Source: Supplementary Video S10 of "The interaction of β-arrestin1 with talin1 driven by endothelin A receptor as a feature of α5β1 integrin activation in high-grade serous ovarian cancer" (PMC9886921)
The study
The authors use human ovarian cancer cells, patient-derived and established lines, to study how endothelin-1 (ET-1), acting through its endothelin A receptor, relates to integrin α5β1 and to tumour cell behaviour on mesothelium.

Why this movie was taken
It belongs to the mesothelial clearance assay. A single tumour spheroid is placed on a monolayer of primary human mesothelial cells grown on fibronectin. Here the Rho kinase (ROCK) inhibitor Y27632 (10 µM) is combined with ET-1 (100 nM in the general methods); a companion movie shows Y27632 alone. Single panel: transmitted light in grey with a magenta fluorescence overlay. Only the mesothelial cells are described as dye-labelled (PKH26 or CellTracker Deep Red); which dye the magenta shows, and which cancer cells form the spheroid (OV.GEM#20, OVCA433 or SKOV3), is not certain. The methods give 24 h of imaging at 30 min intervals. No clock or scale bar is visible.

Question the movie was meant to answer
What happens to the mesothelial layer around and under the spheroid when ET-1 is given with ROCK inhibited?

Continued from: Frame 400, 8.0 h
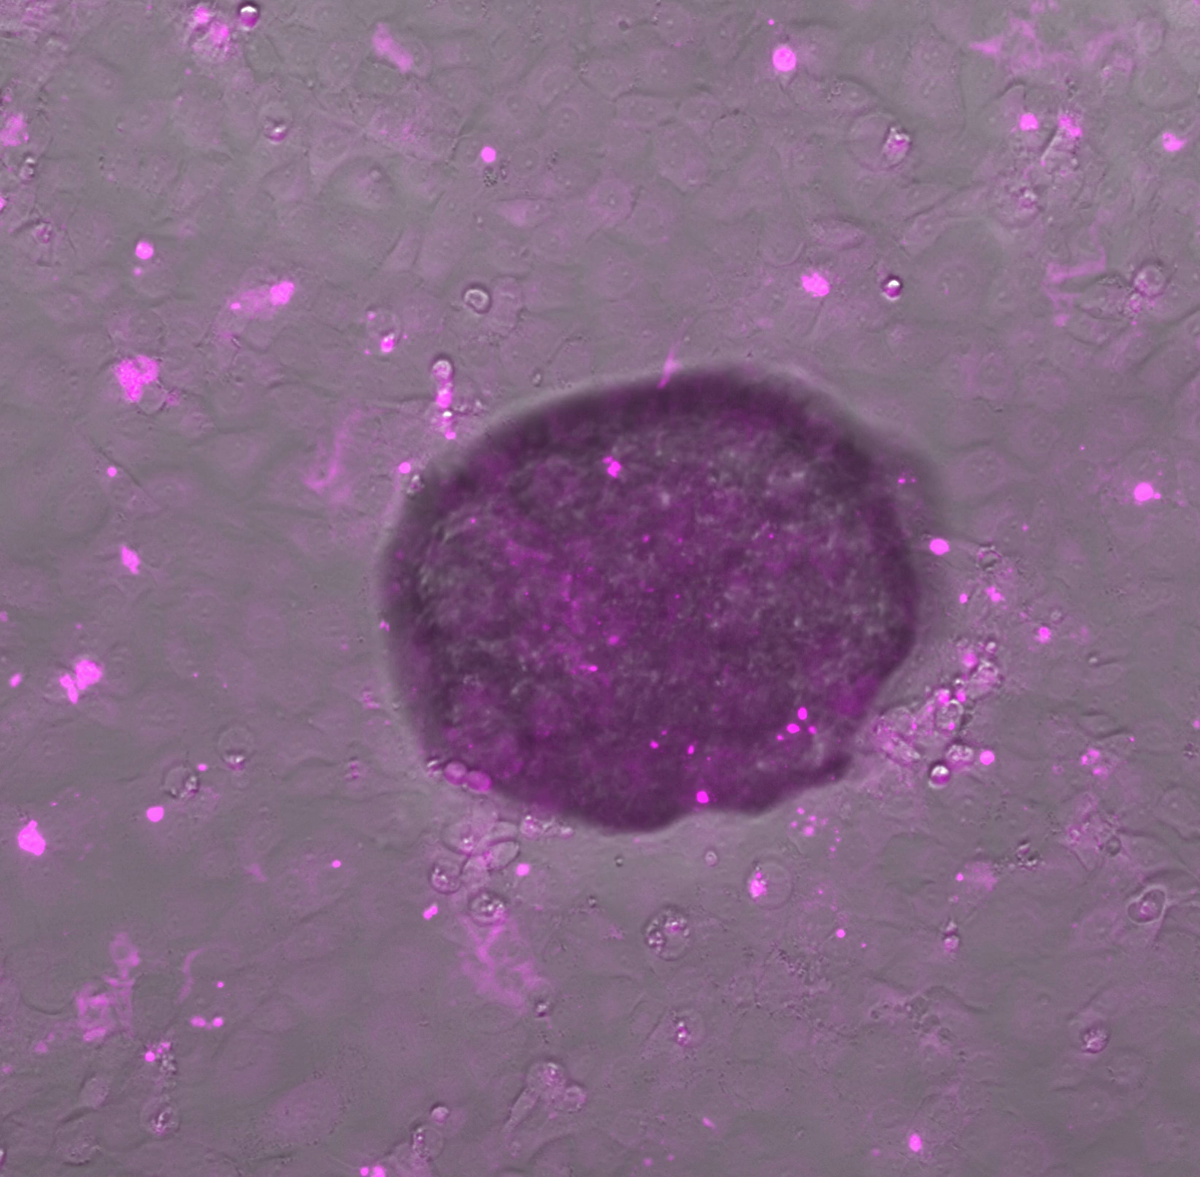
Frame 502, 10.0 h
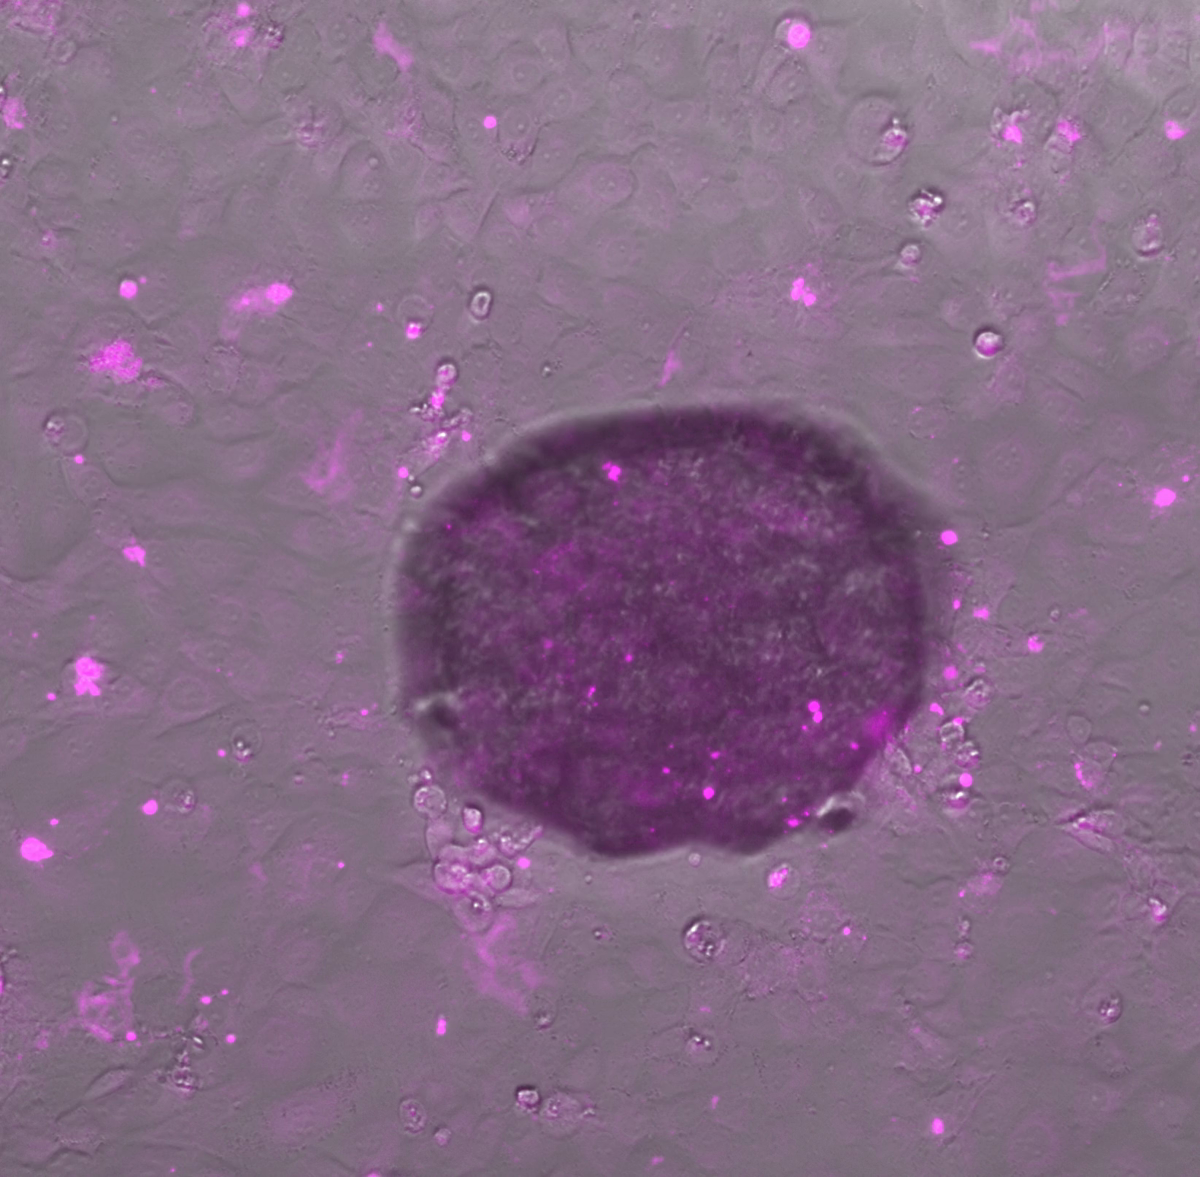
The spheroid keeps creeping over the mesothelium toward its lower side, and the barrier beneath it still holds. Its upper margin has withdrawn past the labelled streak noted at 8.0 h, which now lies fully exposed in unbroken sheet. A fixed body inside the footprint has barely moved, and a group of small labelled bodies below the lower margin has been covered without being swept outward. This fits an aggregate sliding over mesothelium, probably through weak, turning-over contacts.

By 9.0 h two dark, bright-edged bulges had formed on the lower flanks, and they have persisted. They may be tumour cells loosening at the surface or rounded mesothelial cells caught at the margin; neither has become flat spreading.

At one lower flank, rounded, weakly labelled cells have gathered into a tighter cluster, and a pair that overlapped the margin now lies mostly outside it. The spheroid may be nudging already detached cells, since the labelled mesothelial patch just beyond stays in place. New refractile cells far above suggest that stress remains widespread.

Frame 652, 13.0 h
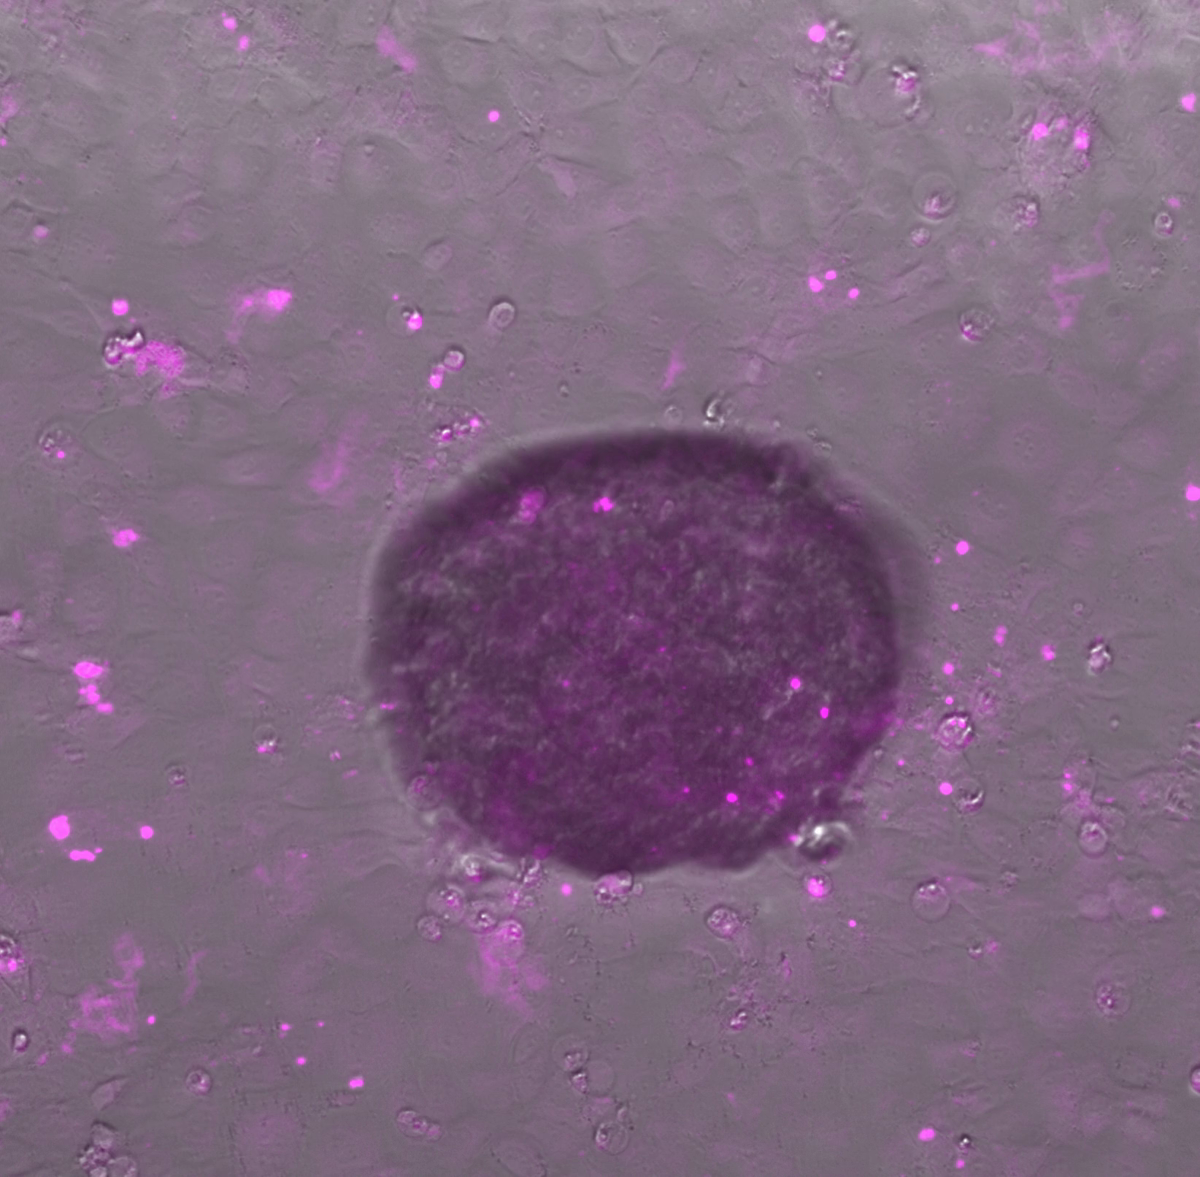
The spheroid keeps repositioning as one cohesive body, now sideways as well as toward its lower side, and the mesothelium still shows no opening around it. By 11.0 h its lower margin had tapered to a blunt point, which flattened again by 12.0 h, so the tumour cells probably rearrange or roll without spreading. Its upper margin withdrew mostly in the last step, exposing continuous sheet and a few rounded cells, while labelled streaks nearby stayed put.

One marker needs correcting: the intense body beneath the upper margin, called fixed at 10.0 h, has now moved with that margin, so it may be attached to the spheroid or dragged mesothelium. Bodies near the lower flank shifted the other way, so they are not carried rigidly by the aggregate.

The side bulge disappeared, while the lower bulge persists as a refractile body. The rounded-cell cluster has been partly covered and loosened, yet the labelled patch beyond remains. This suggests displacement of weakly attached cells rather than coordinated clearance, compatible with reduced ROCK-dependent traction. Granular cells also appeared far away, so stress remains widespread.

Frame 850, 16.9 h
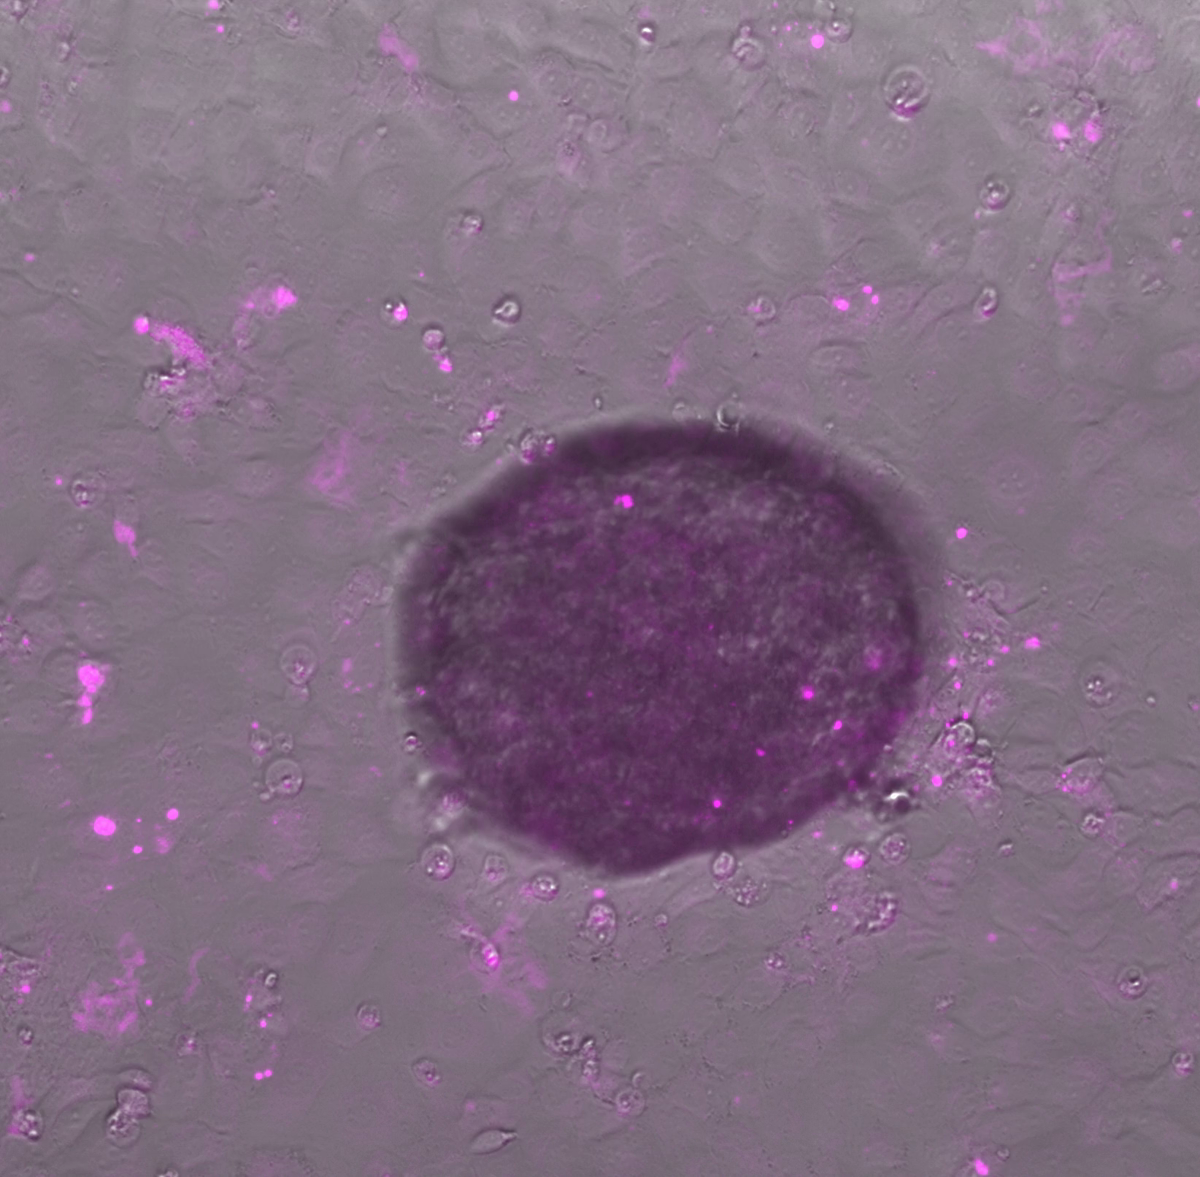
The barrier still holds as the spheroid slips sideways as one body, mostly after 15.6 h. Labelled mesothelial patches near it stay put, and the ground exposed behind its trailing flank remains textured sheet without a gap. Faint ring-shaped labelled cells still fill its footprint, so no opening is evident beneath it. The lower margin has tapered to a blunt point again, without flat spreading, so tumour cells are probably rearranging within a cohesive aggregate.

The intense body that moved with the upper margin remains inside the footprint. A second, more diffuse labelled body beside it, first seen there at 13.0 h, worked outward and now sits at the margin as a rounded, granular cell. It was probably a loose cell trapped at the contact, while the first body may still be attached to the spheroid.

Rounded cells along the lower margin have spread into a loose row, and granular labelled cells have gathered by the advancing lower flank. Local stress or shedding is possible there, but similar cells persist far away. High above the spheroid, a knobbly cell appears to have become a swollen sphere with a labelled crescent, probably late death.

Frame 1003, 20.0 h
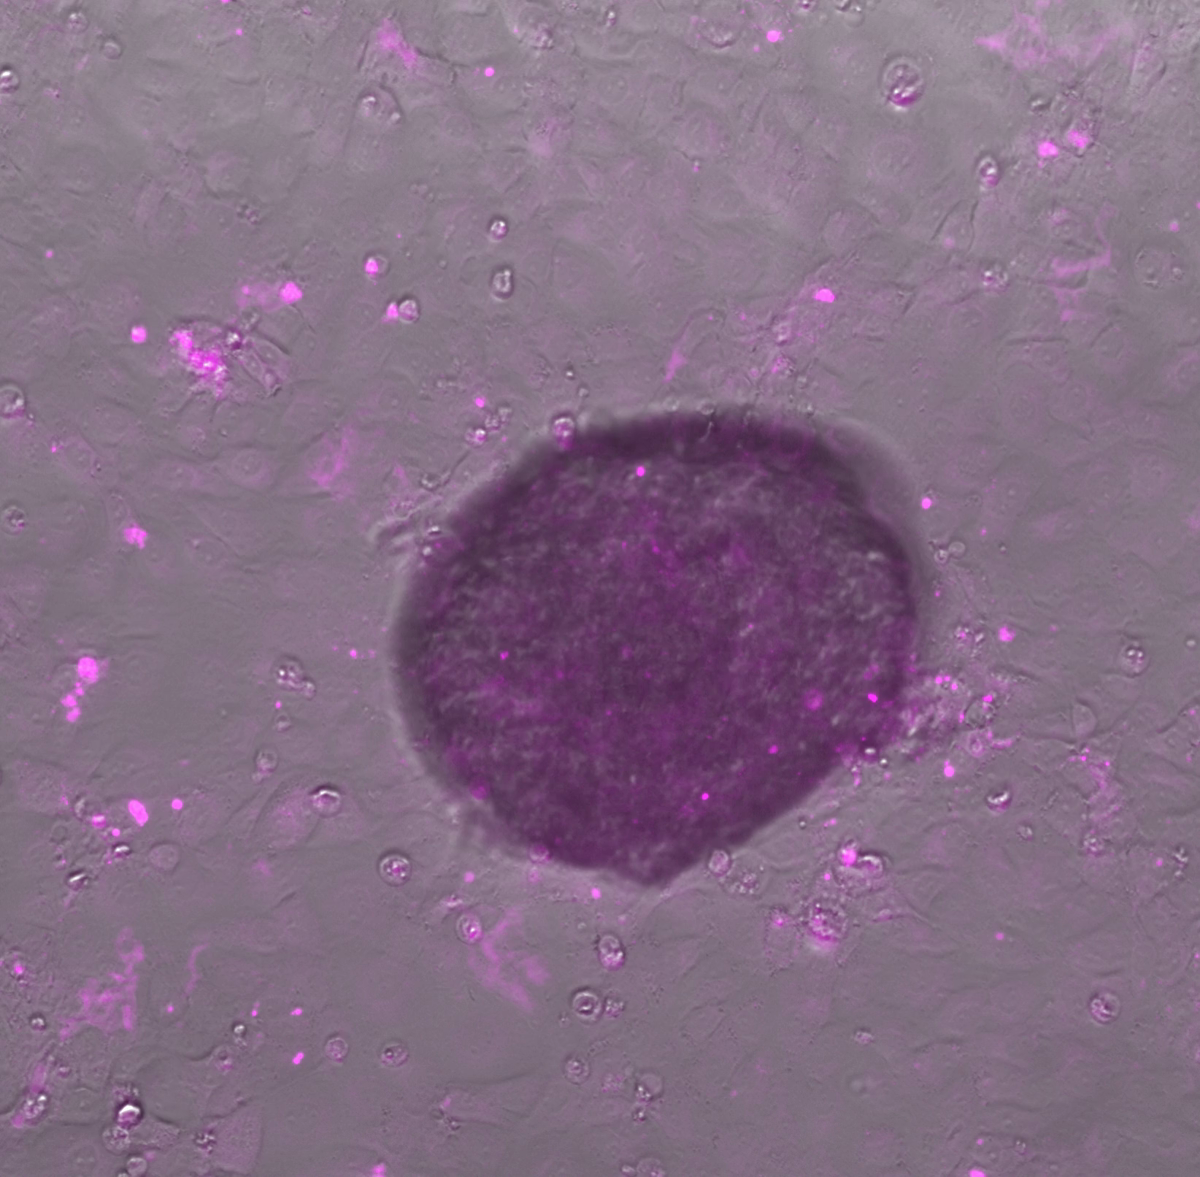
The mesothelium begins to open beneath the spheroid. Under its centre, where labelled cells still filled the footprint at 19 h, a rounded patch has lost its cell outlines and much of its label by 20.0 h. The patch spans about a fifth of the spheroid's length, with labelled cells along its edge, which fits a few mesothelial cells retracting or detaching from the matrix. It could still be cells losing dye or leaving focus. With ROCK inhibited, such a gap would need residual contractility, a ROCK-independent force or loss of already stressed cells; the image cannot tell which.

Outside the spheroid the sheet stays closed while the aggregate changes shape more than position. Its lower margin sharpens into a clearer point, and the upper flank nearest the sheet's labelled patch and the opposite lower flank flatten. Ground exposed at that lower flank remains textured, and the granular labelled cluster beside it now lies closer to or against the margin, which argues against outward clearance there. The dark bulge on this flank has broken into small refractile pieces, probably debris or a dying cell.

A streaked projection extends from the flattened upper flank, perhaps a tether left by a retreating edge. Widespread rounded cells persist.

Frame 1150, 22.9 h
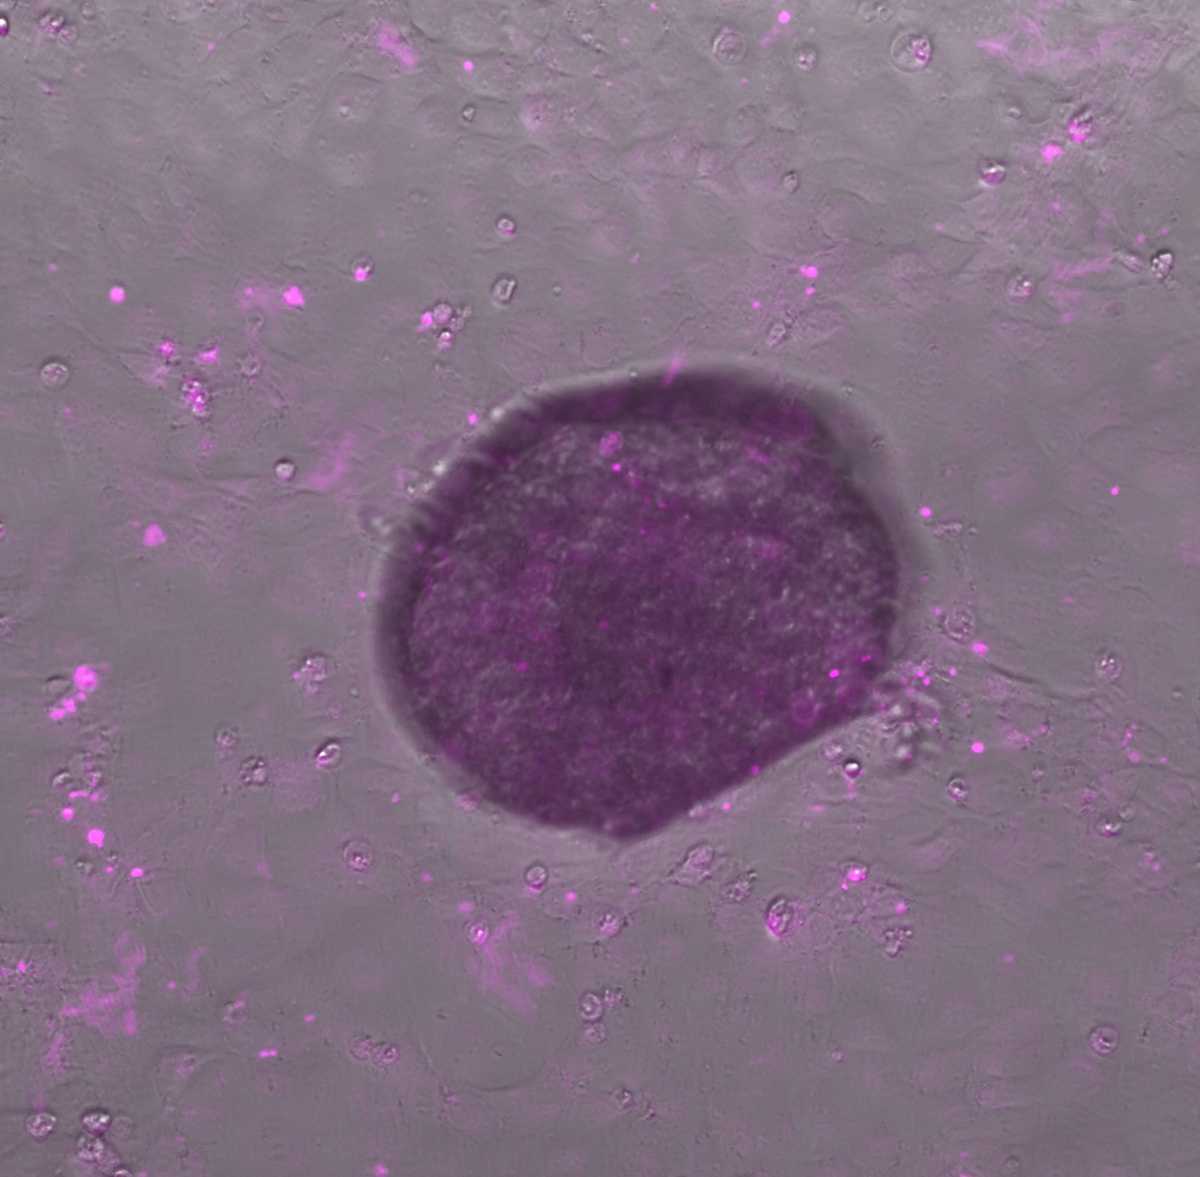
The opening beneath the spheroid widens, so the barrier is no longer intact under it even though no gap shows around its margin. The label-poor central patch has grown to more than a third of the spheroid's length and roughly a tenth of its footprint, smooth inside and bordered by labelled cells. Mesothelial cells there are probably drawing back or detaching progressively, because dye loss alone would less readily give a spreading patch with a clear edge. ROCK inhibition has therefore not fully prevented an opening; whether ET-1 drives it cannot be judged from this movie alone.

The spheroid meanwhile reverses course, gliding back toward its upper side, and the patch extends mainly that way and sideways. Its upper margin reaches the labelled streak exposed earlier without displacing it, and covers the granular cell that had lodged there. Its lower margin withdraws over continuous sheet. Mesothelial cells at the periphery thus stay anchored while those under the centre are lost.

The granular cluster at the lower flank follows the retreating spheroid and looks more bubbly, with faint lines fanning into the sheet behind it, so adhesion may be dragging stressed or dying cells inward. The upper-flank projection has given way to rounded bulges, making a lasting tether less likely. Far away, a bright labelled clump has fragmented, probably continued turnover.

